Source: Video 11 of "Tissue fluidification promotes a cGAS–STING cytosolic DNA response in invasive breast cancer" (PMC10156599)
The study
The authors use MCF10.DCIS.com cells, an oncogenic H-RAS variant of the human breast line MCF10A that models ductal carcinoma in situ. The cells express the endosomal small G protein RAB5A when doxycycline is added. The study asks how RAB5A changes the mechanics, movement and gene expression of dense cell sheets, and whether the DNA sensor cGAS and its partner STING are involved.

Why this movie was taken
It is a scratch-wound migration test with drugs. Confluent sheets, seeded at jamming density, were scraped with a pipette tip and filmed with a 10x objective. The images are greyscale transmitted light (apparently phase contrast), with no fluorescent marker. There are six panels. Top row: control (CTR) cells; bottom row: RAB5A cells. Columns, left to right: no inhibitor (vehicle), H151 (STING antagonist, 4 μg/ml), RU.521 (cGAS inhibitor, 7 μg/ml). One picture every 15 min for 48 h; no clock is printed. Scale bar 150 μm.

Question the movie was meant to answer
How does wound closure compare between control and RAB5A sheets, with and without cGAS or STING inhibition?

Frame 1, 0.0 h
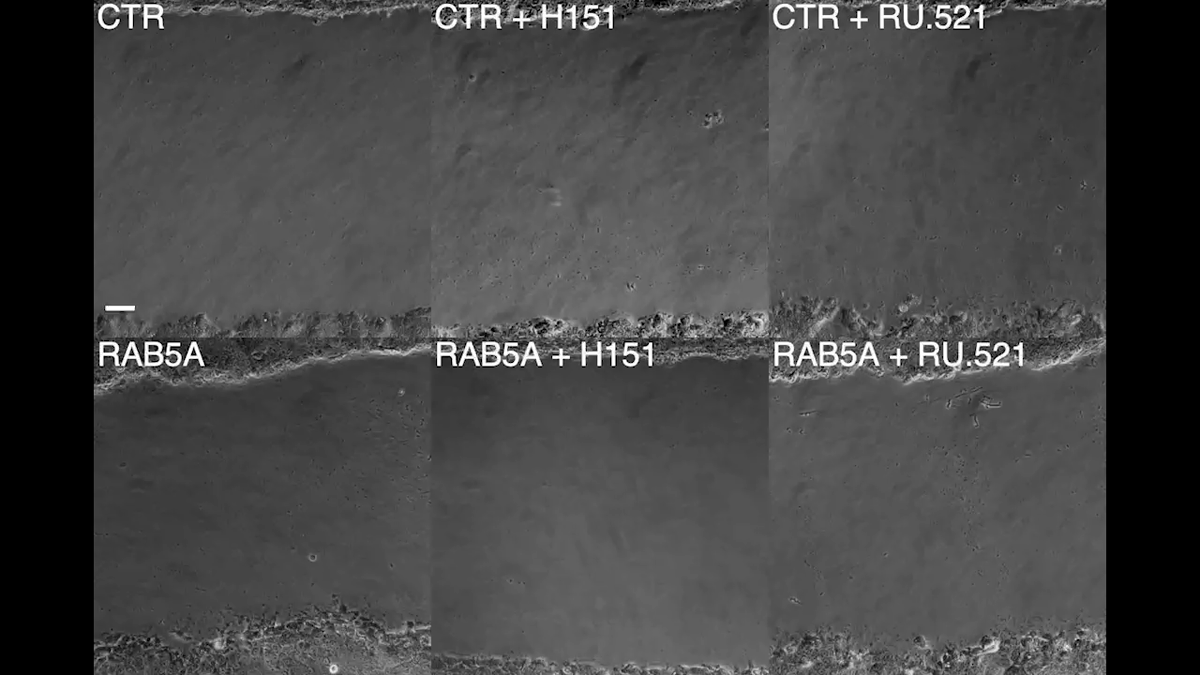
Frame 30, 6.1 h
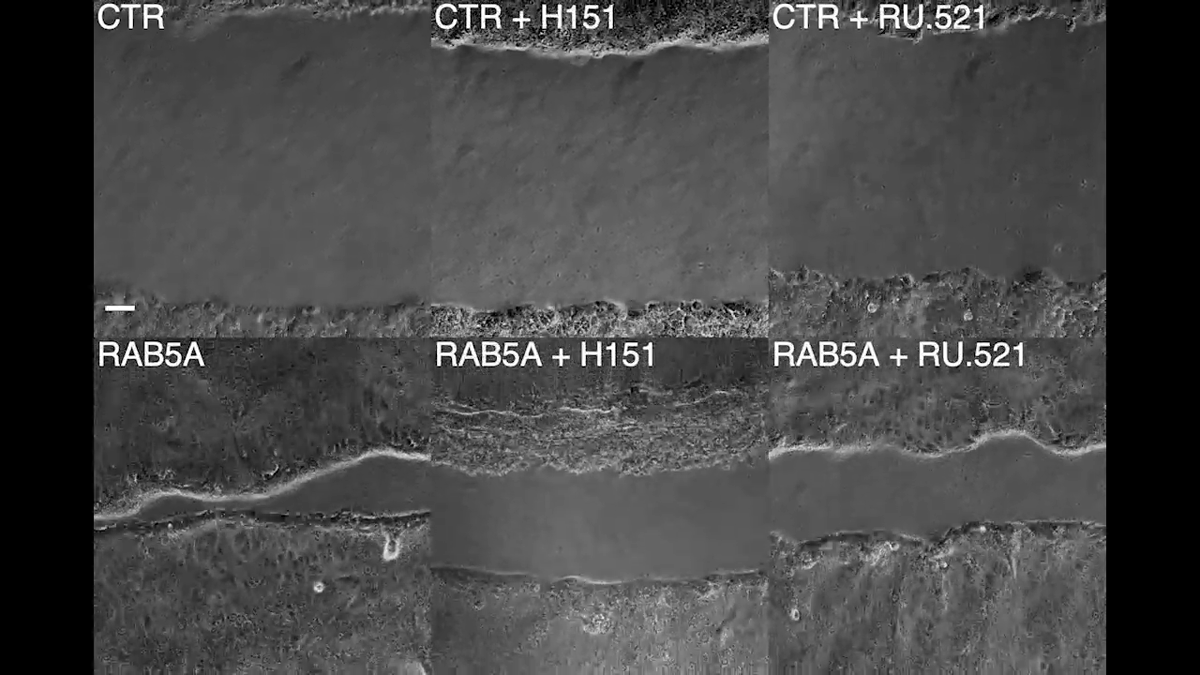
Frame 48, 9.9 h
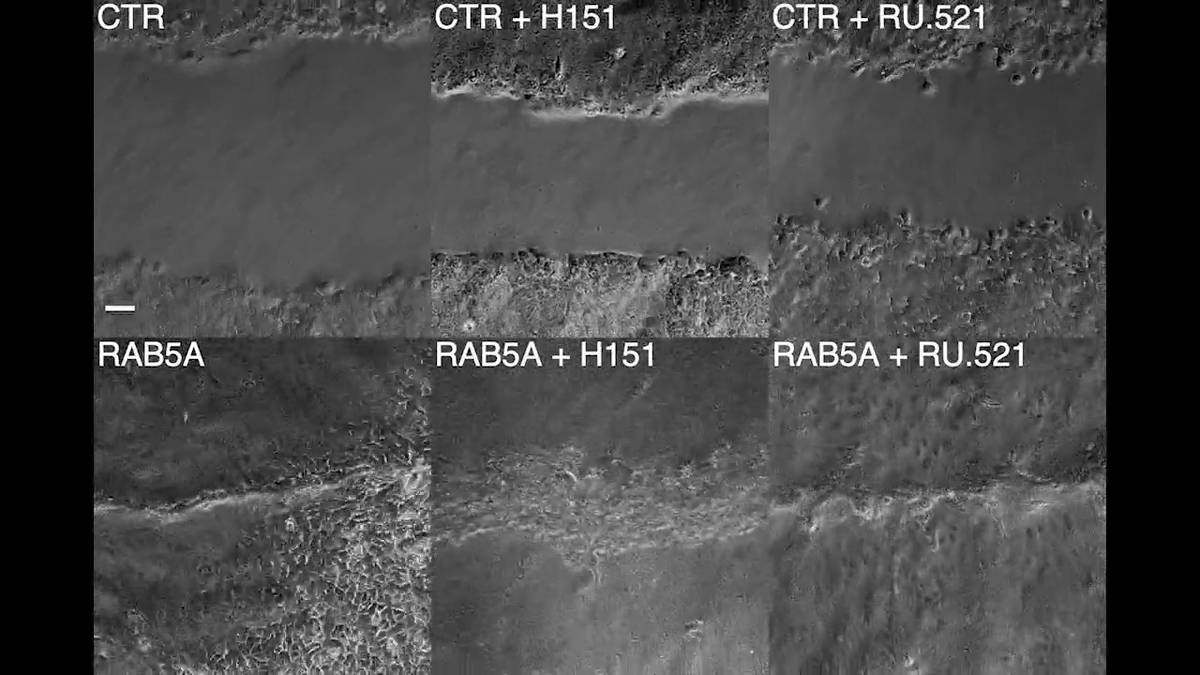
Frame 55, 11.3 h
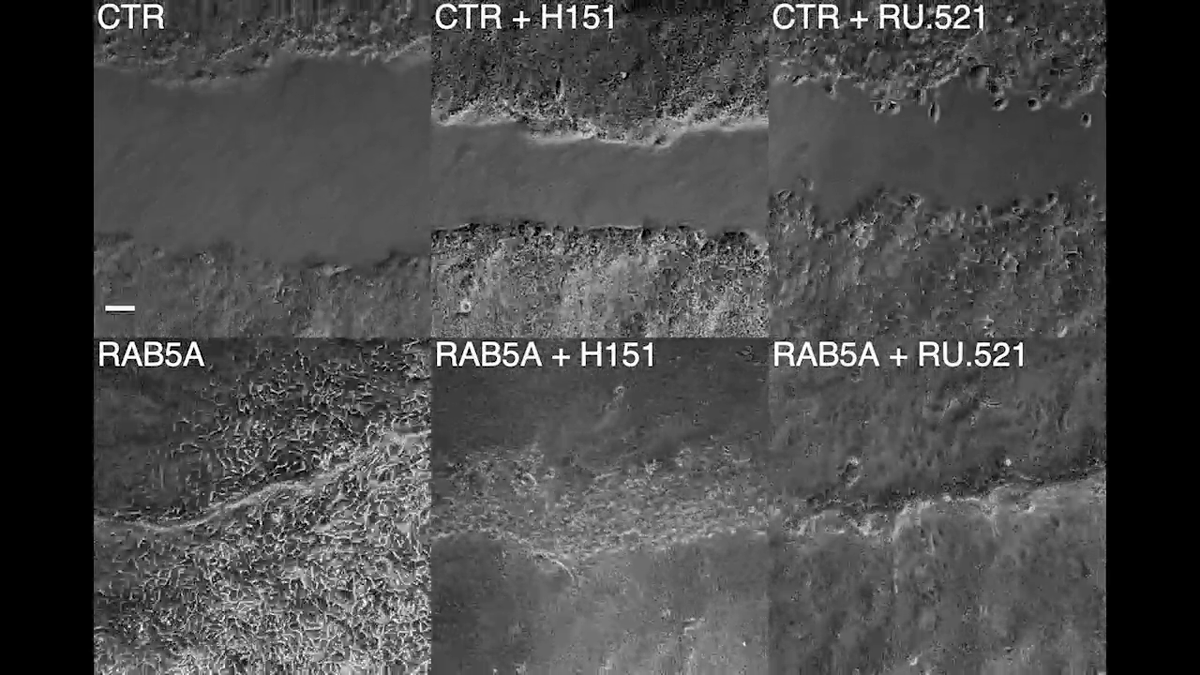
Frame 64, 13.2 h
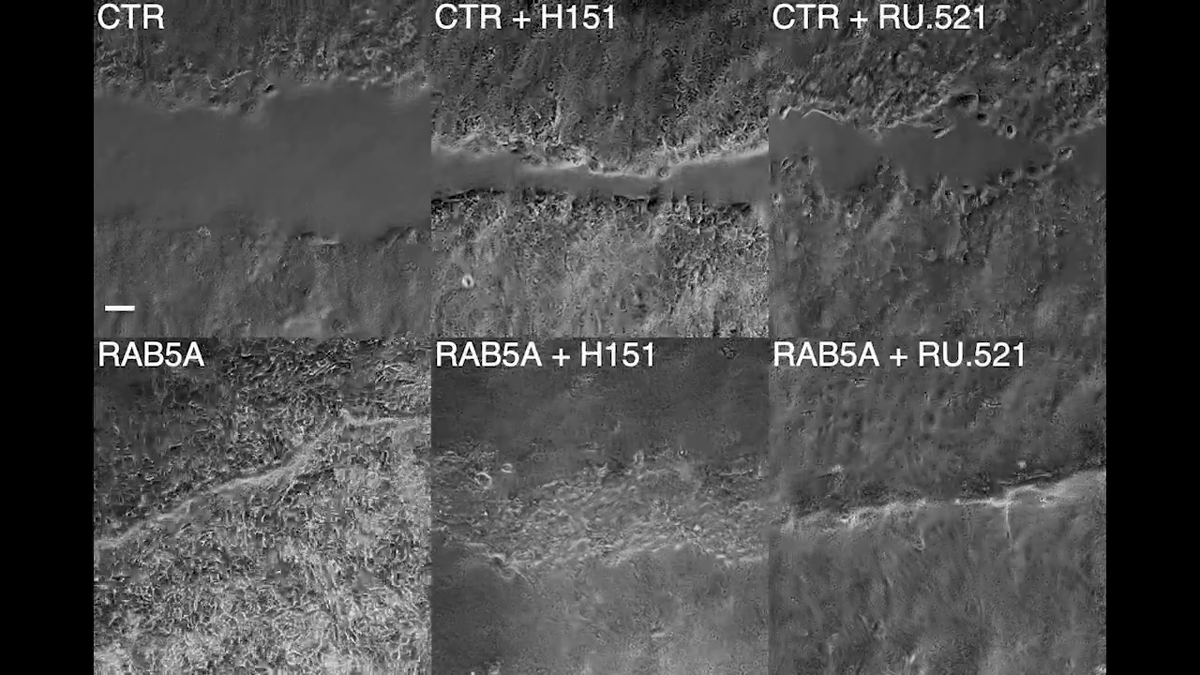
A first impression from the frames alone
Opposite edges of one control wound leave the stalled state at different times. Seen: in CTR + RU.521 one margin had advanced by roughly 100 µm at 6 h and clearly more at 8.2 h, while the facing margin barely moved until about 9 h. In CTR + H151 the opposite margin leads: it advances steadily from 2-4 h while its partner lags. Both edges share medium, drug and time since scraping. Inference: a soluble cue or a simple drug or time clock cannot set the onset alone; local damage, piled tissue, density or stored stress at each edge probably does. This refines the idea of a uniform control delay.

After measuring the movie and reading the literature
Facing wound edges start moving hours apart
In one of three scratched control sheets the two facing edges began to close the gap about three to four hours apart; in the other two the difference was only about an hour, so this looks like ordinary edge-to-edge variation in a scratch test.

The causes proposed for this finding cannot be tested here: there is one field per condition, and too little sheet is in view to measure density, damage or stress. What can be tested is whether facing edges start together.

In 1 of 3 control wounds they clearly do not. In CTR+H151 the upper margin creeps forward almost from the start and passes 80 µm at 2.5-3.4 h; the lower stays put and does so at 6.3-6.7 h. The range covers four thresholds, and the spread along each edge does not bridge the gap, although the lower trace has brief false spikes. Drift is 1-2 px. From 120 to 350 µm the edges move alike, at 60 and 68 µm/h, so the difference lies mainly in when they start.

In the other 2 control wounds the lead is about an hour. In CTR+RU.521 the lower edge leads, as the reader saw, but the upper had gone 77-87 µm by 6 h and 175-191 µm by 8 h, so it did not wait until 9 h. Part of that raw asymmetry is drift. All 3 RAB5A wounds differ by 0.4-1 h; relative to their short lag that is no smaller than in most controls.

Video 12, under Matrigel, gives a mixed answer. None of 5 measurable wounds differs by more than 3 h at 80 µm, but one differs by 1.4-2.4 h, and CTR+RU.521 differs by 2.3-3.8 h at 40 µm, in a field that probably drifts.

A shared drug, medium and clock cannot alone explain the H151 wound if its edges were otherwise equal. That much of the inference holds. Its named causes do not gain support: the late H151 edge does look rounded and granular, but the debris-strewn CTR+RU.521 edge leads, and across 6 control edges start time follows neither initial roughness nor texture, with little power.

The paper fits total area with two lines, keeps the slope after a lag and plots closure speed for 15 fields per condition. It neither separates edges nor reports lags, and its conclusion on closure speed is untouched. Left and right fronts have been tracked separately before, and uneven scratch injury, retraction and stress are known. I call it ordinary scratch-assay heterogeneity. The useful caution is that a lag read from pooled area can blend two different starts.

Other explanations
These overlap and do not sum to one.
1. Optics or detection (rim, shading, crop, label). Against: four thresholds and the eye agree for H151. For: false spikes and few top columns. 0.05 as main cause of H151; 0.3 for the 1 h differences.
2. Stage drift: 1-2 px in Video 11. 0.03 for H151; contributes to CTR+RU.521 and to Video 12.
3. Density or position gradient across the well: fits an edge-wide shift; untestable. 0.2.
4. STING inhibitor: 1 field only; RAB5A+H151 differs by 1 h and Video 12 by about 1.1 h. 0.02.
5. Each edge unjams at its own random time though equal: fits late shift and similar later speed; not separable from local causes. 0.15.

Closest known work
Nearest, opened by passages: PMC7996888 tracks left and right fronts of one scratch separately and plots position and velocity for each. Same: per-edge tracking in phase contrast. Different: a single field, no comparison of start times that I found in the passages read.
PMC3167843 (opened by passages): separates free space from cell damage; retraction is heterogeneous and density-dependent. Does not compare facing edges in the passages read.
PMC6110746 (opened by passages): stress heterogeneity behind the margin precedes leaders, biphasic also in scratches; variation along an edge.
PMC10464081 (opened by passages): pipette scratches vary in width and position.
PMC5990758 (not opened, abstract): density sets front velocity.
Left as new: only the size of the start difference in 1 control wound of this cell line. Seven searches of titles and abstracts found no paper devoted to it.

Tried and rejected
One-dimensional detector, caught by floor debris. Two-line knees, which depend on the later movement included. Phase correlation of the floor, dominated by camera-fixed dust; debris templates used instead. Edge roughness and texture as predictors of start: no relation in 6 edges. 'Debris predicts delay': contradicted by CTR+RU.521. Video 12 vehicle bottom edge: impossible negative advances, left out. My earlier wording that Video 12 shows no comparable asymmetry, and that RAB5A narrows the spread, is withdrawn.

